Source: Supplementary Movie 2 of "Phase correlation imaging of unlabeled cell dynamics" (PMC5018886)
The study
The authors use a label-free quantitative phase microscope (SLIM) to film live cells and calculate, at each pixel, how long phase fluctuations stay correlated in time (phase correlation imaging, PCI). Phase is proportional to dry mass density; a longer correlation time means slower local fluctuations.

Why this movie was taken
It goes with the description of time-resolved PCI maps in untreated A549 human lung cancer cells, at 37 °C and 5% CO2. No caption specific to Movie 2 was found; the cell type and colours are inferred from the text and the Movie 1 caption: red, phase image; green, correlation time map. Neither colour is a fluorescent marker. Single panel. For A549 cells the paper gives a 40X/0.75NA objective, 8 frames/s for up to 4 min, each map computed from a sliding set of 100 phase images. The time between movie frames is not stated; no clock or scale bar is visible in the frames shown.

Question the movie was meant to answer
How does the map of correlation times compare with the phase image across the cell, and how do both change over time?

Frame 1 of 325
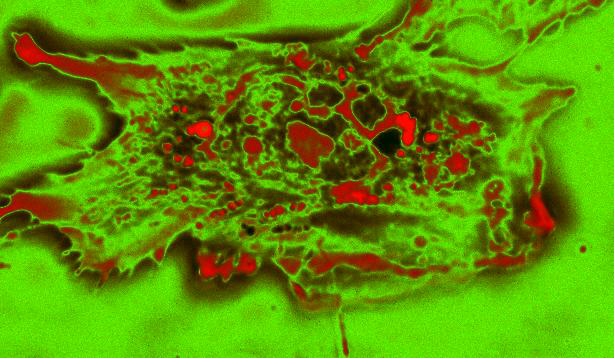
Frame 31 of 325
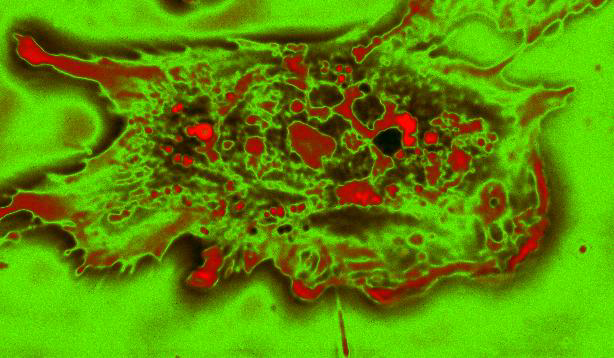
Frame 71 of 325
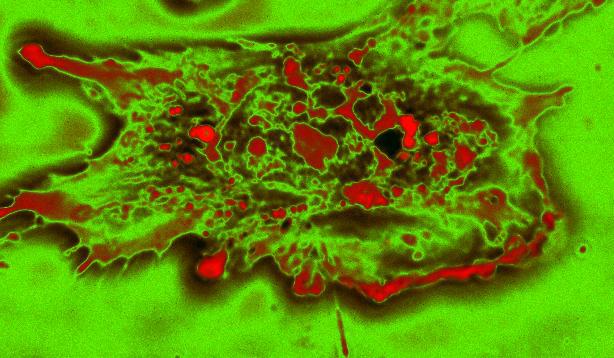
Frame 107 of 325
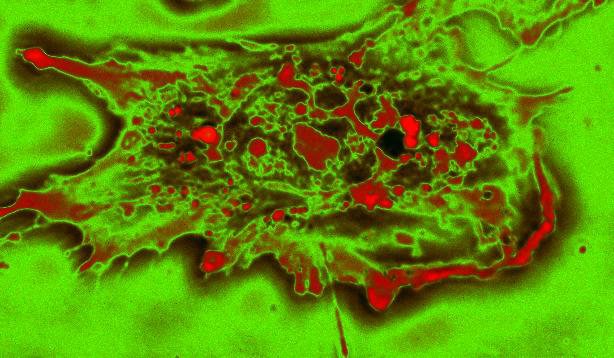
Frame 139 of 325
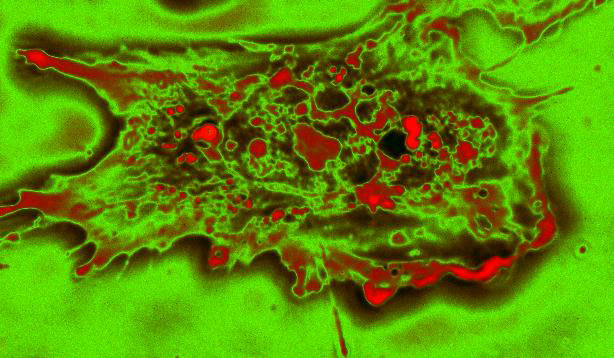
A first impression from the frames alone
The correlation-time signal behaves like a contour of phase close to the medium level, even outside the cell. The map is strong in empty medium and thin lamella, and weak in dense bodies, mass-poor compartments and the halo of cell-free medium outside thick folds. That halo has no organelles to move, yet its map value falls as the adjacent corner fold thickens (about 223-325), and sharp map lines outline nearly every body. A map of intracellular dynamics alone would not be expected to do this. An offset, detrending, noise or display dependence on phase value is inferred. Moving halos could also add true phase fluctuations, so the dependence need not be purely computational.

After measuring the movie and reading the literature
"Cell dynamics" map mostly follows static phase level
In this one movie, the green map meant to show how fast material moves in a cancer cell is mostly predicted by how far each pixel's phase lies from that of the medium, even in the cell-free halo, so it may largely compare signal with noise rather than show motion; the cause is untested without raw data.

The decisive tests, raw phase stacks with an offset added and fixed cells, cannot be run, so the cause below is inferred. The pattern itself is seen in 2 of 2 movies, strongly in this one and more weakly in Movie 1.

The green signal was read upside down. The supplement shows this cell twice: correlation time in green, bright over dense bodies and halos, and bandwidth in green, bright in the medium. Both movies match the bandwidth version, and Fig. 3b, the same cell's correlation time, is high where the movie is dark. The caption says correlation time. "Weak" green therefore means long correlation time.

Green mostly depends on how far the phase lies from the medium's level, in either direction. Phase level alone predicts 90% of the variance of log green in Movie 2 and 69% in Movie 1; local activity alone predicts 36% and 45%. At equal temporal variation, green is 218 at medium level and 50 at strong phase. In cell-free medium beside the thickening corner fold, green drops from 159 to 52 as the halo deepens; a curve learned elsewhere predicts 167 to 58. A nearly still halo follows the same curve. The bright outlines are places where phase crosses the medium's level.

Some measurements fit less well. A dust speck was brighter than predicted early on (160 against 131), and a halo at the image border fits badly. Dust rings in Movie 1 imprint on green but follow phase level only weakly. Active pixels are 13-24% darker at equal phase, so motion has a real minor part.

What makes it so? A simulated frozen cell plus white noise, with the mean phase left in, gives rank correlation 0.945. Removing each pixel's mean and keeping the real motion gives at most 0.68, and almost nothing in the still halo. The likeliest cause (65%) is that static phase was kept. This contradicts the supplement's Eq. 1, and I tuned the noise. A common slow gain fluctuation after mean removal imitates the map equally well (0.944); measured gain is about 1-3% in 7 of 8 windows, biased low, so I leave it 22%. Either way, the map would follow static phase relative to noise.

The paper says contrast depends partly on path length and its figures show the halos, but it calls the maps independent of morphology. Dynamic OCT practice already removes zero frequency for a similar reason. What is new is the measured curve and the simulation. It is a measurement warning, not new biology, and is not extended to the drug or senescence data.

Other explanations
(a) Mean removed as stated, with a slow gain fluctuation common to all phase values: about 22%. For: 30% gain with noise 3 gray gives 0.944 and halo 0.977, 10% gain with noise 1 gives 0.944, as good as the offset model; gains in positive and negative pixels correlate in 7 of 8 windows (r 0.42-0.94). Against: measured gain sd is only 0.5-1.1% (negative pixels) and 0.8-2.9% (positive) in 7 of 8 windows, so it needs very small noise. That gain is biased low, since low-residual pixels were chosen and detrended. The eighth window (9-13%) contains the frame-188 glitch, which may only be display scaling, so unchanged green there is weak evidence.
(b) Real slow phase fluctuation from moving halos and ruffles, as main cause: about 6%. For: active pixels are 13-24% darker at equal phase; simulation reaches 0.68. Against: R2 0.36 for activity alone; near-zero match in the still halo.
(c) True intracellular dynamics dominate: about 2%. Against: the halo and dust in medium have no organelles yet follow the trend.
(d) Display or codec cross-talk: about 5%. For: compression does print green outlines into red. Against: the curve is two-sided, and the separately coloured Fig. 3b shows the halo rings and outlines.

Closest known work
Nearest: PMC5018886 (source, opened): same maps, states a path-length dependence without quantifying or explaining it.
PMC12642996 (opened in passages): dynamic OCT guide; leaves out the zero frequency before spectral moments because of the static background, and treats a flat spectrum as noise-dominated. Same principle, different technique.
PMC11530848 (opened in passages): temporal phase noise limits phase-fluctuation maps and is removed by decorrelation; cites the source paper. In those passages no level-dependent bandwidth and no test of PCI.
PMC5364506 (opened in passages): negative halo is an optical artefact in the same group's phase imaging; nothing on correlation time.
PMC11196589, PMC9005622: search abstracts only.
Left as new: the measured phase-level curve in two movies, and the simulation separating mean-kept from mean-removed. No critique of PCI was found in eight searches of titles and abstracts, which is a limited search.

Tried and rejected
Registration jitter as source of outlines (steep edges at medium level are brightest). Real motion with the mean removed, noise 0.3-15 gray: never above 0.68. Common gain: disfavoured, not excluded. Spliced or repeated green frames: none. Phase rank test within Movie 1 dust rings: weak, -0.23 and -0.41, which does not support the claim there. Movie frame interval from background noise correlation: too contaminated by compression.

